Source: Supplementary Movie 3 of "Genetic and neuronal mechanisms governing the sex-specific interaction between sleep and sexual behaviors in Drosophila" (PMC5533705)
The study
The authors manipulate and image neurons in fruit flies to ask how sleep and sexual behaviour influence one another. Two groups matter here: P1 neurons, male-specific and involved in courtship, and DN1 neurons, circadian clock neurons involved in sleep.

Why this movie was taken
It belongs to a test of functional connection between P1 and DN1. In the test, P1 neurons carry P2X2, an ATP-gated channel that depolarises cells, and ATP is applied. This movie is the genotype without P2X2 (R18H11-LexA/LexAop2-GCamp6m; R15A01-GAL4/+). It shows an explanted male brain in saline. DN1 neurons express the calcium sensor GCaMP6m (grey, brighter when calcium rises); P1 neurons are not labelled. The methods describe 10 mM ATP puffed near P1 neurons (25 ms, 20 psi). Single widefield view, 40x water objective, camera at 3 Hz according to the methods. The moment of ATP application, playback speed and scale are not given; no clock or scale bar is visible in the first and last frames.

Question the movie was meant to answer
What does GCaMP6m fluorescence in DN1 neurons do over time when ATP is applied to a brain whose P1 neurons lack P2X2?

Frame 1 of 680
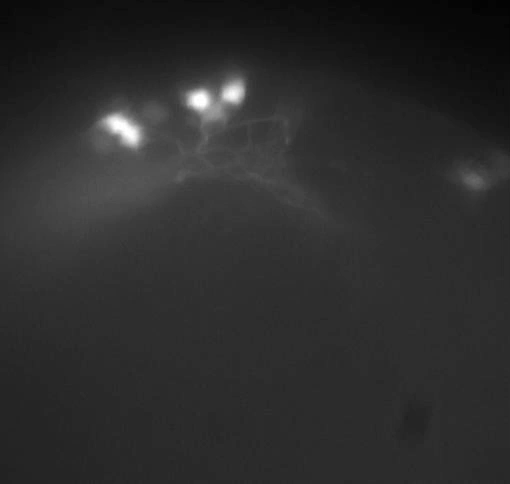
The DN1 clock neurons sit in the dorsal brain as small clusters of cell bodies, each sending a neurite into a fine arbor where it exchanges signals with other neurons. In other work, R18H11 marks five to six PDF-receptor-positive posterior DN1s, and its LexA version adds a few others (PMC9100938). When such a cell fires, calcium enters through voltage-gated channels and GCaMP6m brightens, so the sensor reports spiking indirectly and with a lag of a fraction of a second or more.

The experiment asks whether P1 activity reaches these cells. Flies lack native P2X receptors (PMC3853471), so ATP should directly gate P2X channels only where P2X2 is supplied. Here P1 has none, so any DN1 response would have to come from the ATP itself, the pressure of the puff, or spontaneous activity.

At the start, one cluster has two bright rounded somata, the outer one at the brain margin, and an elongated bright body, probably two touching cells, with dimmer somata on either side of it. A greyer body is wedged beneath the paired somata, either another cell or the base of their joined neurites, and thin neurites run from it into a faint mesh. A weaker cell body lies far across the brain, probably in the opposite hemisphere. The differences may reflect DN1 subtype, resting calcium, sensor expression or focal depth; one frame cannot separate these. The brightest somata reach the top of the display, which could hide further rises.

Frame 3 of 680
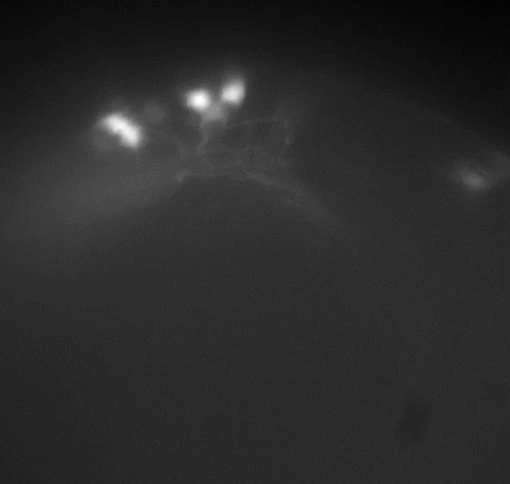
The DN1 neurons have probably not changed their calcium, although every cell looks slightly dimmer. The paired somata, the elongated body, the dim somata and the cell far across the brain all lose about 6 to 9%, and so does the diffuse glow beneath the cluster. If each movie frame is one camera frame, only about two-thirds of a second has passed. Cells firing or falling silent on their own would change by different amounts and leave the surrounding glow alone, so a change in how the first frame was displayed is the likeliest cause. Bleaching this fast is less likely, though a small common fall in calcium cannot be excluded.

The fine arbor fades by the same proportion as everything else, so this is not evidence that calcium fell in the neurites. Nothing here marks the ATP puff, so the level after this step serves best as a provisional baseline.

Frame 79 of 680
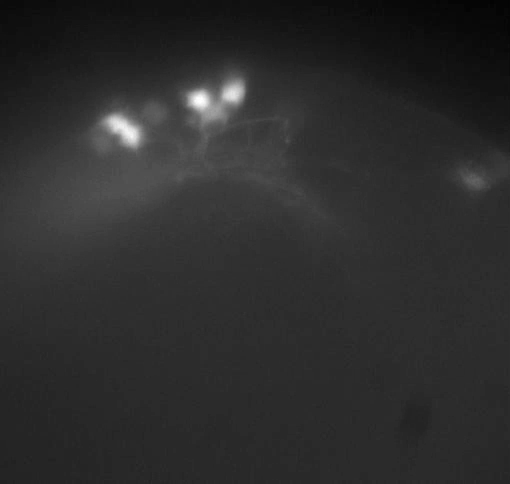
The DN1 neurons give no burst-like response, which would be a fast rise and slower decay in GCaMP6m, over about 25 seconds if each movie frame is one camera frame. They are not perfectly level, however. Both dim somata beside the elongated body gain about 15% over the tissue around them, and the grey body beneath the paired somata gains about 10%, while the outer half of the elongated body, away from the arbor, loses a little. The brain does not slip sideways and the fine arbor stays about as distinct.

A slow change in resting calcium in the dim cells or a slight tilt in depth could each produce this. It precedes any sign of ATP, so cells here can drift by this much without being stimulated. The brightest soma holds almost exactly the same level, probably because the movie is scaled to its brightest point; a change shared by all DN1 cells would then appear as an opposite change in the tissue around them, and there is little.

Steady GCaMP6m is not proof of silence: posterior DN1s fire spontaneously in other work (PMC8959858), and regular firing could look constant at the soma.

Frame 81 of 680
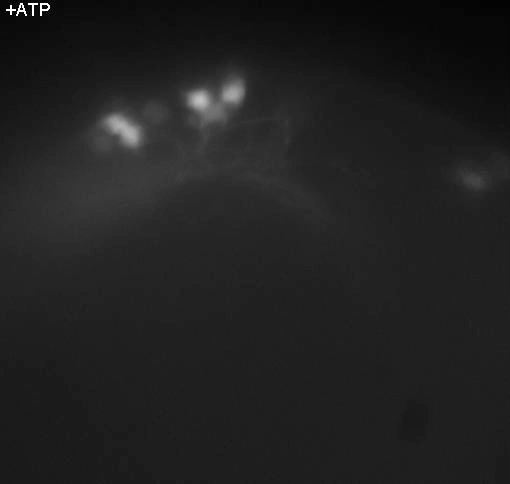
The movie's own label announces ATP, and the DN1 neurons show no calcium rise in the first instants. If the label marks the puff, everything seen before it is pre-ATP baseline, about 26 seconds if each movie frame is one camera frame.

All the somata dim together by about 28%, but this is not DN1 inhibition. The cell across the brain, the unlabelled tissue and even the dark surroundings of the brain fall by the same proportion. That is what happens when the display is rescaled, probably because the white label has become the brightest object in the frame. Brightness during the label should therefore be compared only with other labelled frames.

The somata hold their positions and outlines, so if the puff has landed it has not visibly pushed the tissue. It is too early to call the cells unresponsive, since ATP needs time to spread and any indirect, peptide-mediated or metabolic effect could take seconds or longer.

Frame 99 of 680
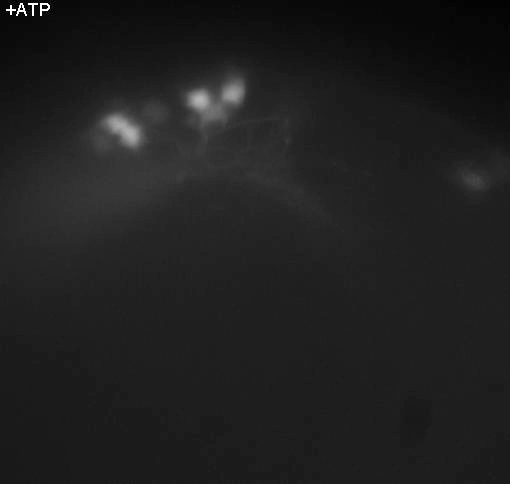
The DN1 neurons show no calcium rise through what should be the first 6 seconds after ATP, if each movie frame is one camera frame. With the label probably fixing the display scale, this stretch may be the clearest view of shared changes, and their direction is slightly downward. The paired somata lose about 5%, the outer half of the elongated body about 3%, and the dim somata and the cell across the brain 2 to 3%; the inner half of the elongated body stays level. Unlabelled tissue falls by about 3% as well, so bleaching or fading illumination explains most of this better than inhibition. No wave of calcium passes from one cell to another.

ATP opens P2X2 within milliseconds, and GCaMP6m reports a burst of spikes within about a second. Fast excitation of DN1 by ATP itself, or by the puff's pressure, would therefore probably have shown by now, provided the ATP has reached these cells. That fits P1 neurons without P2X2 having no means of being driven by it. A slower effect, through peptides or ATP breakdown to adenosine, remains possible.

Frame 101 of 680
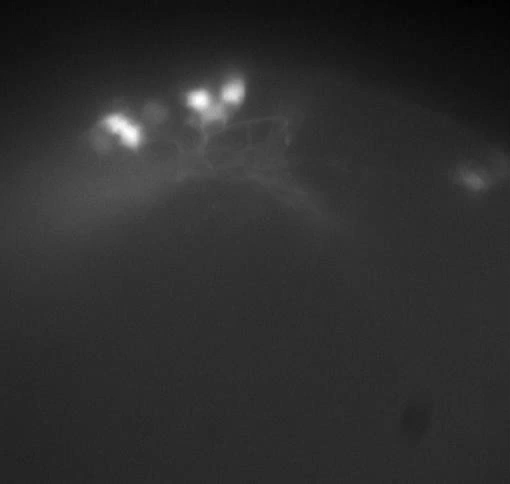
The DN1 neurons probably have not changed their calcium here, although every soma and neurite brightens abruptly as the ATP label disappears. The paired somata, the elongated body, the dim neighbours and the cell across the brain all step up by a similar proportion within about two frames, and so does tissue without DN1 cells. A synaptic or peptide-driven response would raise GCaMP6m in DN1 cells above their surroundings, probably with different timing in each cell. Instead, their relative brightness is kept to within a few per cent, and the arbor emerges with everything else.

The dimming began and ended with the label, as expected if the display is stretched to the brightest object in each frame. Compared with the last frames before the label, the dim somata are only 2 to 4% brighter and the surrounding tissue 1 to 2%, so ATP has produced no clear net change. A rise shared by all the cells would have made that tissue look darker, and it does not. The label lasted about 20 frames, far longer than the 25 ms puff in the methods, so its removal need not mean ATP has gone. Slow effects remain untested.

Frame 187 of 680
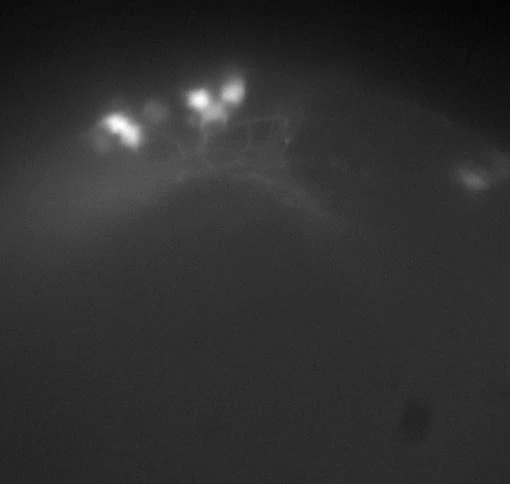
The DN1 neurons still give no rise-and-decay response to about 35 seconds after the label appeared, if each movie frame is one camera frame, but the balance among the bright somata shifts. The outer half of the elongated body gains about 6% over some 5 to 10 seconds, roughly 25 to 30 seconds after the label, and then stays up. The inner half, toward the arbor, falls by nearly a tenth and the outer paired soma slides down by a similar amount. The brightest point therefore passes from the inner paired soma to the elongated body, whose two halves swap order.

Opposite changes in two touching halves suggest a slight tilt through the focal plane, although a small sustained rise in one cell and a fall in the other cannot be excluded. A shared excitation should have moved the cells in the same direction. The dim somata and the cell across the brain, which have room to brighten, stay within a few per cent of the surrounding tissue.

A strong fast response to ATP is therefore unlikely, while a slower one through peptides or adenosine is still open. The movie shows neither P1 activity nor ATP delivery.

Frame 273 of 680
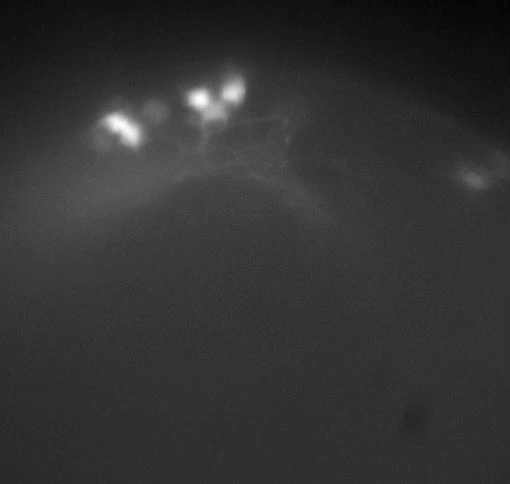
The DN1 neurons show no distinct calcium response to roughly a minute after the ATP label appeared, if each movie frame is one camera frame, but most of the scene brightens by nearly a tenth near the end. The paired somata sag and then recover, the dim somata gain about 6%, and the arbor, the glow and the unlabelled tissue rise with them. The outer half of the elongated body, now usually the brightest point, does not rise.

Since the display appears to be scaled to the brightest point, this pattern may mean that the brightest cell has lost signal and everything else has been stretched upward. The cell across the brain softens and fails to rise with the tissue, and the brain begins to slip by a small fraction of a soma's width, so a change of focus probably contributes. A true DN1 response should lift the somata above nearby tissue; after allowing for the tissue, none rises.

It is too soon to exclude slow effects. In the companion brain whose P1 neurons carry P2X2, the first large change comes only about 70 seconds after its label, slightly later than the time reached here.

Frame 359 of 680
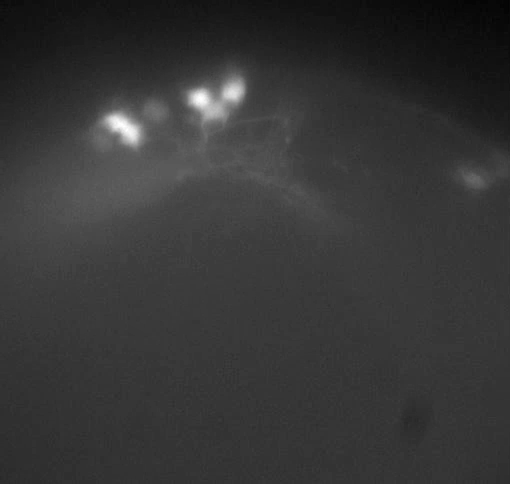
The DN1 neurons show no calcium response through about a minute and a half after the ATP label, if each movie frame is one camera frame, and this is the first stretch where the comparison with P2X2 bears strongly. In the companion brain with P2X2 in P1, the isolated bright soma loses more than half its signal relative to the tissue at the matching delay. Here the somata lose no more than about a tenth relative to the tissue, and the dim cells beside the elongated body, which have the most room to brighten, roughly keep pace with it.

The inner half of the elongated body rises by about 5% and returns over tens of seconds, too slow and too small to resemble a burst. The diffuse glow and the tissue creep up by several per cent. Because the brightest soma sets the display scale, that apparent gain probably reflects fading or defocus of this soma at least as much as extra light, though autofluorescence or a gradual calcium rise in neurites below focus cannot be excluded.

The control therefore stays nearly flat when the P2X2 brain does not, though the P2X2 brain also shifts position as it changes, so focus may contribute to that difference.

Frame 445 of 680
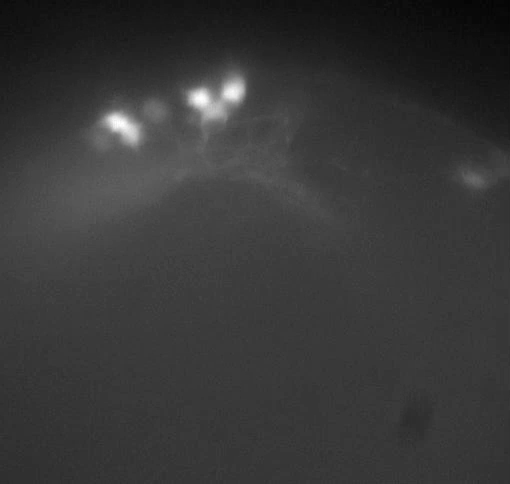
The DN1 neurons still give no burst-like calcium response about two minutes after the ATP label, if each movie frame is one camera frame, but their somata do not hold brightness in step. The inner half of the elongated body, toward the arbor, loses about 12%, while the outer paired soma gains about 10% and becomes fuller. The dim soma between the elongated body and the pair stays level.

A slight tilt or sinking of the explant probably explains these opposite, slow changes, since the whole brain continues to slip and the cell across the brain stays softer than it began. If the elongated body is two touching cells, one could instead be losing resting calcium or bleached sensor, and a small calcium rise in the outer paired soma cannot be excluded. Neither resembles a shared excitation by ATP. In the companion P2X2 brain, the isolated bright soma is deeply dimmed through most of this same delay, and no cell here does anything comparable, so the control still fits DN1 cells receiving no strong drive without P2X2 in P1.

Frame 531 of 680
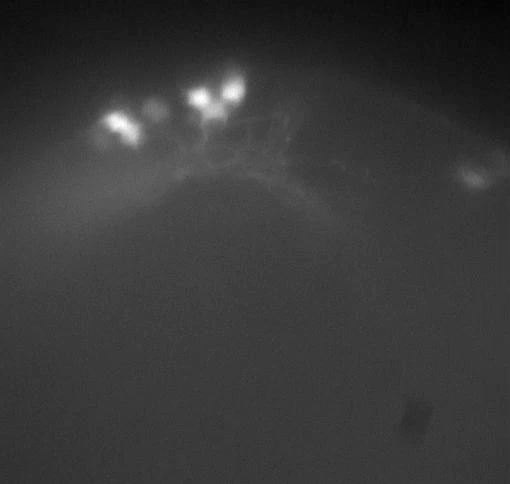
The DN1 neurons show no burst-like response to about two and a half minutes after the ATP label, if each movie frame is one camera frame, but the somata continue to wander. The inner half of the elongated body regains about 7% by the middle of the interval and then falls back, and the outer paired soma reaches its highest level before starting down. The dim cell between the elongated body and the paired somata, well below saturation, gains about 6%, more than the tissue around it.

These changes take tens of seconds and peak at different times, so they look more like small movements through focus than a shared input. A slow rise of resting calcium in the dim cell remains possible; it is smaller than the gain the same cell made before ATP. The partial recovery in the elongated body argues against bleaching alone.

The neurites are informative here. In the companion P2X2 brain the arbor lights up, as fine bright processes, near the end of the matching delay. Here the arbor changes by only about 1% and its processes do not stand out more, which makes a late, sustained effect of ATP on DN1 cells less likely without P2X2.

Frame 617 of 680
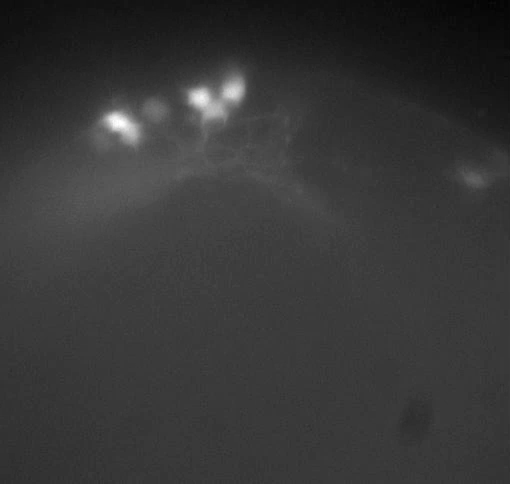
The DN1 neurons still show no calcium rise about three minutes after the ATP label, if each movie frame is one camera frame. Most of the labelled cells drift downward instead. The inner half of the elongated body and the outer paired soma each lose about a tenth, the inner paired soma about 8%, and the dim cell between them, the cell across the brain and the arbor about 6%. Unlabelled tissue falls by only about 2%.

The outer half of the elongated body appears constant, but as the brightest point it sets the display, so part of this shared decline could be a small gain in that one cell. The near-constant tissue suggests that most of it is a true loss of GCaMP6m signal. The brain slips further during this stretch, so defocus probably contributes, with bleaching after long excitation or a slow fall in resting calcium as alternatives.

A gradual decline this late is unlike excitation reaching DN1 from P1. It leaves the control without a detectable ATP-driven response, over a baseline that is not flat.

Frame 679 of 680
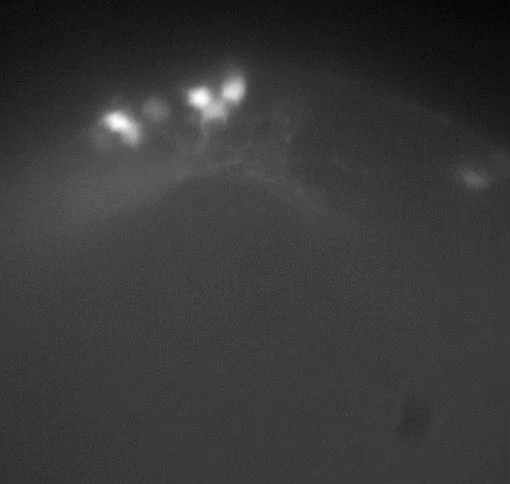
The DN1 neurons end the recording without a detectable calcium response, about three minutes and 20 seconds after the ATP label if each movie frame is one camera frame. The inner paired soma recovers about 8% and the outer one about 4%, while the inner half of the elongated body slips a little lower. The dim cell, the cell across the brain and the arbor stay nearly level.

The recovery of the paired somata shows that their earlier decline was not simply bleaching, which would not reverse. Small movements through focus fit better, and slow changes in resting calcium cannot be excluded. The inner half of the elongated body, which has faded for longer without recovering, remains the strongest candidate for bleaching or a falling calcium level.

With P1 lacking P2X2, neither ATP nor the puff visibly excites DN1 somata. A response in the P2X2 genotype could therefore be attributed to P1 activation, provided ATP delivery and tissue movement were equivalent. This brain alone cannot show that P1 connects to DN1, and small changes in the brightest somata or fine neurites could be missed.

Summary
DN1 clock neurons help time activity and sleep. When they fire, calcium enters and GCaMP6m brightens. Here P1 neurons lack P2X2, so ATP should have no direct way to excite them, and any DN1 response would have to come from ATP itself, the puff or spontaneous activity.

Times assume one movie frame per camera frame at 3 Hz. The movie is displayed so that the brightest soma always looks about equally bright, so slow changes can be read only by comparing cells with each other and with the tissue. For about 26 seconds before the ATP label no soma burst, though the dim somata gained about 15% over their surroundings. While the label showed (frame 81 to about frame 100, 27–33 seconds), everything looked about 28% darker because the white label reset the display; within that stretch somata and tissue drifted down by a few per cent. No soma then showed a burst-like rise and decay up to frame 679, about 3 minutes 20 seconds after the label appeared. Slow, unsynchronised drifts did occur: relative to the tissue, the paired somata lost about 30% over the movie, the inner half of the elongated body about half and the cell across the brain about 45%, while the dim soma between them ended close to its pre-label level. The brain slipped by about a tenth of a soma's width, so focus, bleaching and small changes in resting calcium cannot be fully separated.

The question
DN1 somata show no detectable GCaMP6m response to ATP when P1 lacks P2X2. Frames 1–79 give the baseline, frames 81–99 cover the labelled period and must be compared with each other, and frames 101–679 show no transient afterwards; a brief rise of about 10% in one soma would have been noticed. A rise shared by all cells would have made the tissue look darker after the label, and it did not.

The companion brain with P2X2 in P1 gives the contrast. About 70 seconds after its label, its isolated bright soma begins to lose most of its signal relative to the tissue, then recovers, and its fine neurites light up about two minutes or more after the label. At the matching times here (roughly frames 290–510) no such change appears. That brain also shifts position as it changes, so part of its change may be focus. ATP arrival and P1 activity are not visible in the control, and one brain of each genotype supports, but does not prove, that P1 activity reaches DN1.

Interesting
First, neighbouring DN1 somata differ strongly in brightness. In other work R18H11-LexA labels several posterior DN1 types (PMC9100938), so these could be different cell types, or cells with different resting calcium, sensor level or depth. I am confident of the difference but not its cause. A calcium-insensitive red protein driven by the same R18H11-LexA, imaged in z-stacks, would separate these.

Second, the two halves of the elongated body change in opposite directions about 25–35 seconds after the label, and the inner half later fades much more than the outer. If these are two touching cells, one may be losing resting calcium, or it may be bleaching or leaving focus. I have low confidence in a calcium change. Ratiometric volumetric imaging, with and without ATP and at lower light, would test it.

Third, no obvious spontaneous calcium bursts appear in the somata for nearly four minutes, although posterior DN1s fire spontaneously in other work (PMC8959858). They may be silent here, or firing steadily enough for a somatic sensor to show constant brightness. I am moderately confident that large bursts are absent. Patch-clamp recording with simultaneous imaging at several clock times would distinguish silence from steady firing.

